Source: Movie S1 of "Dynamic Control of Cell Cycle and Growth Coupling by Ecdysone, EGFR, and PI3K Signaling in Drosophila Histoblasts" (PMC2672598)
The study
Histoblasts are the progenitors of the adult abdominal epidermis. They sit in small nests among larval epidermal cells (LECs), which grow and endoreduplicate during larval life. The authors combine genetic clones with live confocal imaging in pupae to study how growth and the cell cycle are controlled in histoblasts.

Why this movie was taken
It is part of the basic description of histoblasts early in metamorphosis, about 1–5 h after puparium formation, with no gene perturbation mentioned. It shows the anterior dorsal nest. A single histoblast (arrow at the start) was labelled with GFP (green) by the FLP-OUT/FRT method. Nuclei carry the histone marker His2-YFP (called red in the caption; orange to yellow in the frames). Other green cells and fine green lines are visible but are not described in the caption. Single panel; printed clock from 0 to 240 min; the paper gives 5 or 10 min between images for its live imaging. No scale bar visible.

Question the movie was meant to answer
How do the marked histoblast and its neighbours behave over these hours, with what timing, and does cell number or size change?

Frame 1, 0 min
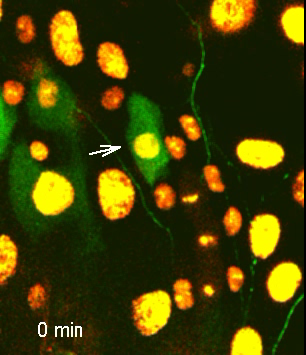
The anterior dorsal nest is a small island of diploid histoblasts within a sheet of larval epidermal cells (LECs). The two populations differ in nuclear size: histoblast nuclei are small and clustered, while the surrounding LEC nuclei have about three to four times their projected area, as expected after endoreduplication. From other work, histoblasts are arrested in G2 during larval stages, and an ecdysone pulse at puparium formation restarts division through the Cdc25 phosphatase String (PMC4538364); the descendants later replace the LECs as adult epidermis. Labelling one cell's whole cytoplasm lets its descendants be counted and their size compared with the founder's, which tests whether growth accompanies these divisions.

The nest is already active, but its cells are not in step. The marked histoblast is in interphase, with a rounded, uncondensed nucleus inside a large, elongated cell body. Its nucleus has about 1.4 to 1.6 times the projected area of the uncondensed histoblast nuclei around it, which may reflect more growth or a different section through it; size alone does not show whether any neighbour has divided. Just beyond it, His2-YFP is compacted into a short bar, probably a metaphase plate seen edge-on, and two more neighbours hold compact chromatin that is probably mitotic too. The GFP-positive cell with a huge nucleus is probably a labelled LEC, and the fine, branching processes are probably neurites of labelled sensory neurons beneath the epidermis.

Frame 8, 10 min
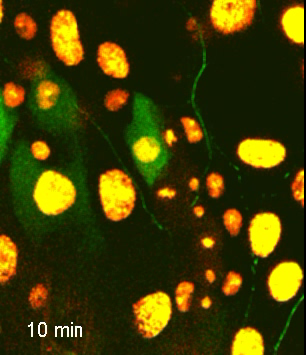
Mitosis is moving quickly through the nest: within 10 min two histoblasts separate their chromosomes and two others condense theirs. The metaphase plate noted earlier has become two small, compact chromatin masses, separated at right angles to the plate as expected for anaphase to telophase. A compact mass farther along the nest has also given a pair, which confirms mitosis there rather than a dying nucleus; the third remains single and condensed.

The two neighbours closest to the marked cell have gone from rounded interphase nuclei to condensed chromatin, one bar-like and probably at metaphase. Such rapid entry fits cells already waiting in G2, with String probably activating Cdk1 at slightly different times in each cell.

The marked histoblast stays in interphase, with little change in size. Neighbours with smaller nuclei are only now entering mitosis, so a smaller nucleus here does not mark a cell that has already divided. The LEC nuclei show no mitotic condensation, as expected of endoreduplicated cells.

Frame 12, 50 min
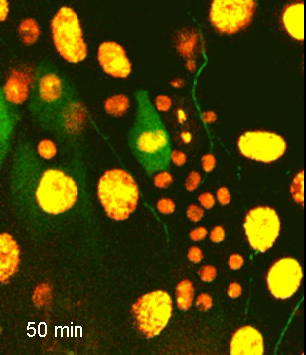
The nest completes a nearly synchronous round of division, and the marked histoblast is one of the few cells left out. The two neighbours condensed beside it separate their chromosomes about 10 min apart, and the third compact mass also resolves into two daughter nuclei, so it too was mitotic. Three further cells follow from uncondensed or early condensing chromatin, each going through alignment to separation within about 20 min. By 50 min eight unlabelled histoblasts have given about sixteen rounded, decondensed nuclei, and a ninth is in anaphase next to the marked cell.

Each daughter nucleus is smaller than its mother's and the nest still fits between the same LECs, as expected if stored larval mass is being partitioned without new growth. Unlabelled cell outlines cannot prove this. Brief mitoses with staggered starts suggest that each cell reaches a Cdk1 threshold, probably set by String, at its own time.

The marked cell's nucleus has become more oval, with patchier chromatin, possibly an early approach to prophase, but it has not condensed. An elongated nucleus at the nest's far end also stays undivided.

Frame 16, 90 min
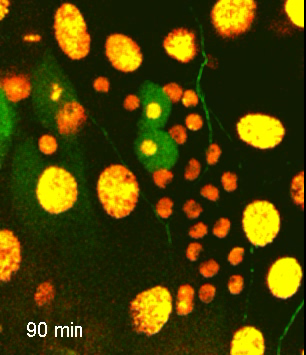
The marked histoblast now divides, so it was late rather than arrested. Its patchy chromatin at 50 min was probably early prophase: the chromosomes are condensed at 60 min, lie in a plate across the cell's long axis at 70 min, and have become two nuclei by 80 min. Meanwhile the cell loses its narrow tip and broadens, consistent with mitotic rounding, then pinches at the waist into two GFP-positive daughters. Their nuclei enlarge slightly by 90 min, probably by decondensing.

Each daughter is smaller than the mother, and together they fill roughly her territory, direct support for partitioning stored mass with little growth; projected area is not volume, however. The neighbour on its LEC-facing side divides almost in step.

Two small-nucleus cells beyond the nest, one of them GFP-labelled, condense their chromosomes by 90 min. They are diploid cells, possibly histoblasts of an adjacent nest on a later schedule. Earlier daughters remain in interphase, and the elongated far-end nucleus is still undivided.

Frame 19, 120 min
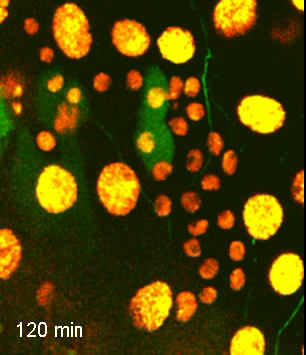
The first division wave is over in the nest, and its cells are in interphase together. No nest nucleus condenses over these 30 min, and the elongated far-end nucleus stays undivided. The marked daughters end their mitotic rounding: both lengthen and the outer one tapers again, probably as cortical tension falls and adhesion to neighbours spreads. They still fill about the mother's territory, so there is no clear sign of growth. Their nuclei keep enlarging, probably through decondensation and perhaps replication; in other work these early cycles lack the gap phases that would allow growth (PMC4538364), but His2-YFP cannot show replication here.

The small diploid cells beyond the nest are dividing on a later schedule. Both that had condensed by 90 min separate their chromosomes by 100 min, leaving rounded daughter nuclei, two of them in one faintly GFP-labelled territory. A third cell farther out condenses by 110 min and separates its chromosomes by 120 min. This clustering suggests a neighbouring histoblast nest, but it could also be a detached part of the same one, since dorsal nests are sometimes split at the end of larval life (PMC8967408). Either way, timing may be set locally despite a shared systemic ecdysone signal.

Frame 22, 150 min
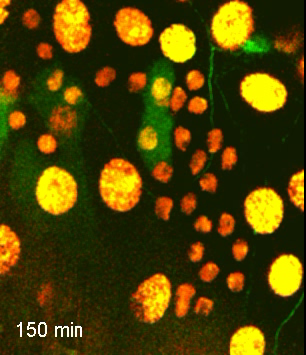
The nest's histoblasts stay in interphase together: none of their nuclei condenses or divides in these 30 min. Their nuclei are now about a third larger in projected area than the new daughter nuclei were at 50 min, and the inner marked nucleus has grown by more than half since 90 min. That lasts longer than decondensation alone would be expected to, so replication for the next round could be under way, though His2-YFP cannot show it. The marked daughters flatten the waist between them and settle into a slimmer, straighter column, probably through continued spreading and packing against neighbours. Their projected area does not increase, which still gives no sign of cell growth.

In the presumed adjacent nest, the cell that was separating its chromosomes at 120 min finishes: its daughter nuclei move apart and become larger and rounder, consistent with decondensation.

The elongated far-end nucleus becomes longer and waisted without condensing, so this is not evidence of mitosis; it may be deformed, or two overlapping nuclei that earlier notes counted as one. An LEC beside the nest shifts more than the histoblasts, suggesting local tissue movement. The new GFP-positive body near it may have been carried into focus, or be a migrating cell.

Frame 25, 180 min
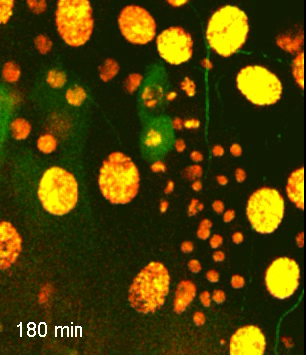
The nest enters a second, nearly synchronous round of mitosis, about 130 to 160 min after these cells were born in the first, close to the cycle of about 2.7 h measured before 3 h in other work (PMC8967408). No nucleus was clearly condensed at 150 min. At 160 min chromosomes are compact in most of the far half of the nest and in one cell beside the clone; many have separated by 170 min, and by 180 min around a dozen histoblasts have divided again. The quiet interval must therefore have included replication if these cells remain diploid, probably in a cycle with little gap time for growth.

The marked sisters are late again and not quite in step, about 100 min after their birth. The inner one rounds up around compact chromatin, while its sister's chromatin is patchy within a nucleus that keeps its outline, at most early prophase. New daughter nuclei are smaller still, though recent mitosis contributes, and the nest gains little area, consistent with further partitioning without much growth.

The presumed adjacent nest stays in interphase. The elongated far-end nucleus becomes more oval without dividing, favouring deformation over two overlapping nuclei.

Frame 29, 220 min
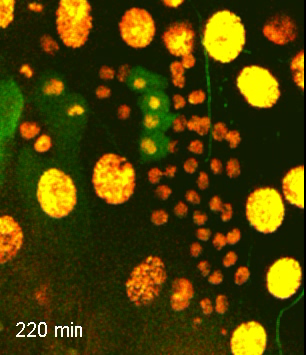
The marked clone completes its second division, so one histoblast has become four without visibly enlarging its territory. The inner sister is in anaphase at 190 min. The outer sister's nucleus is still uncondensed then; it aligns a metaphase plate across a fully rounded cell at 210 min and has two daughters by 220 min, so the sisters divide about 20–30 min apart. Both divide roughly along the clone's long axis, stacking four cells in a row, each roughly a quarter of the founder's projected area. This fits continued partitioning of larval mass, though cell thickness is unseen.

Their two outer neighbours condense by 200 min and give four nuclei by 210 min, again close to the clone's schedule. The remaining mitoses inside the nest also finish, and its nuclei enlarge slightly, probably by decondensing. Among the last are the likely daughters of the metaphase cell seen at the start, which divide at about 190 and 200 min, some three hours after birth; an early first division does not guarantee an early second.

The presumed adjacent nest is now starting a second round: compact chromatin appears in several cells, about two hours after its first. A similar cycle length with a retained delay suggests shared cycle control with locally offset starts.

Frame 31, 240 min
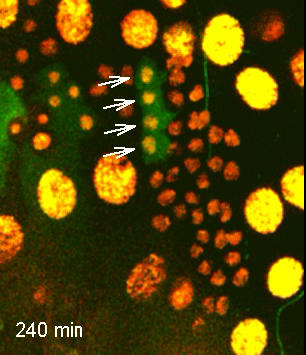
The main nest returns to interphase after its second division wave, while the presumed adjacent nest carries out its own. The two labelled cells there divide about 10 min apart: one separates its chromosomes at 230 min while the other is still at metaphase, and by 240 min their faintly GFP-positive territory holds four rounded nuclei. Three unlabelled neighbours also divide, two by 230 min and one by 240 min. Two nuclei stay single: a rounded one that has not divided in either round, and the sister of one of the cells that has just divided, so this wave is not strictly synchronous even between sisters. The second clone's one-to-four sequence, roughly 130 min between divisions, supports a similar cycle running with a local delay.

The marked founder's four daughters remain in a row, with slightly larger nuclei, probably from decondensation. The outermost cell realigns with the column as it spreads after mitosis. The clone still covers about the founder's area, if anything 10 to 20% less, so over 240 min cell number quadruples while projected cell size falls to about a quarter, consistent with division spending stored larval mass.

The oval far-end nucleus has missed both waves, so it is probably not a cycling histoblast.

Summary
Histoblasts are diploid progenitors that, from other work, grow without dividing during larval life and wait in G2. Here they spend that stored mass on rapid divisions among large endoreplicated LECs, which do not divide. Most of the nest divides between 0 and 50 min, each mitosis taking about 20 min or less. The marked cell is late: its chromosomes condense at 60 min, align at 70 min and form two nuclei by 80 min. No nest nucleus condenses from 90 to 150 min, though nuclei keep enlarging; this pause must include replication if the cells stay diploid, but His2-YFP cannot show it. A second wave starts at about 160 min and ends by about 220 min; the marked daughters divide at about 190 and 210–220 min, leaving four cells in a row. Most cells of the presumed adjacent nest, which could be a split part of the same one, divide at about 100–120 and again at 220–240 min. Ecdysone acting through String (PMC4538364) probably triggers the first wave, but neither was imaged.

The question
The marked histoblast divides twice, giving one cell (0–70 min), two (80–180 min) and four (220–240 min), with about 115–140 min between divisions. Its neighbours make the same two divisions, mostly earlier, with about 130–190 min between them. The clone's total area stays close to the founder's, ending if anything 10–20% smaller, so projected cell size falls to about a half and then a quarter, and nuclei shrink too. The movie answers clearly for number and timing; 0, 120 and 240 min show it best. It answers partly for size: projected area suggests little growth, but cell thickness and neighbours' outlines are unseen. It shows one marked nest clone and does not test the cause.

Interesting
1. Sisters divide close together, but rank in the wave is not simply inherited. Second divisions of most sister pairs in the nest fall within about 15 min, and the marked and LEC-facing lineages are late twice. Yet among the other lineages the time of the first division does not predict the second, and the earliest divider's likely daughters are among the last. Local String control or different reserves could explain this. Confidence is moderate, because sisters are also neighbours; live String and FUCCI reporters with lineage tracking across many nests would test it.

2. The clone divides three times roughly along one axis, although the second-round cells round up first. This is not special to the clone: its nine unlabelled nest neighbours that divide by 50 min also separate their chromosomes close to the nest's long axis. Tissue tension, planar polarity or a memory of cell shape could orient the spindle. Confidence is high for the row, low for the cause. Spindle imaging, laser cuts and planar polarity mutants would separate these.

3. An oval nucleus at the nest's far end misses both waves. It may belong to another cell type, such as a muscle, tracheal or blood cell, or to an arrested histoblast. Confidence is high that it did not divide, low on identity. Histoblast and cell-type markers, membrane labelling and z-stacks would tell.

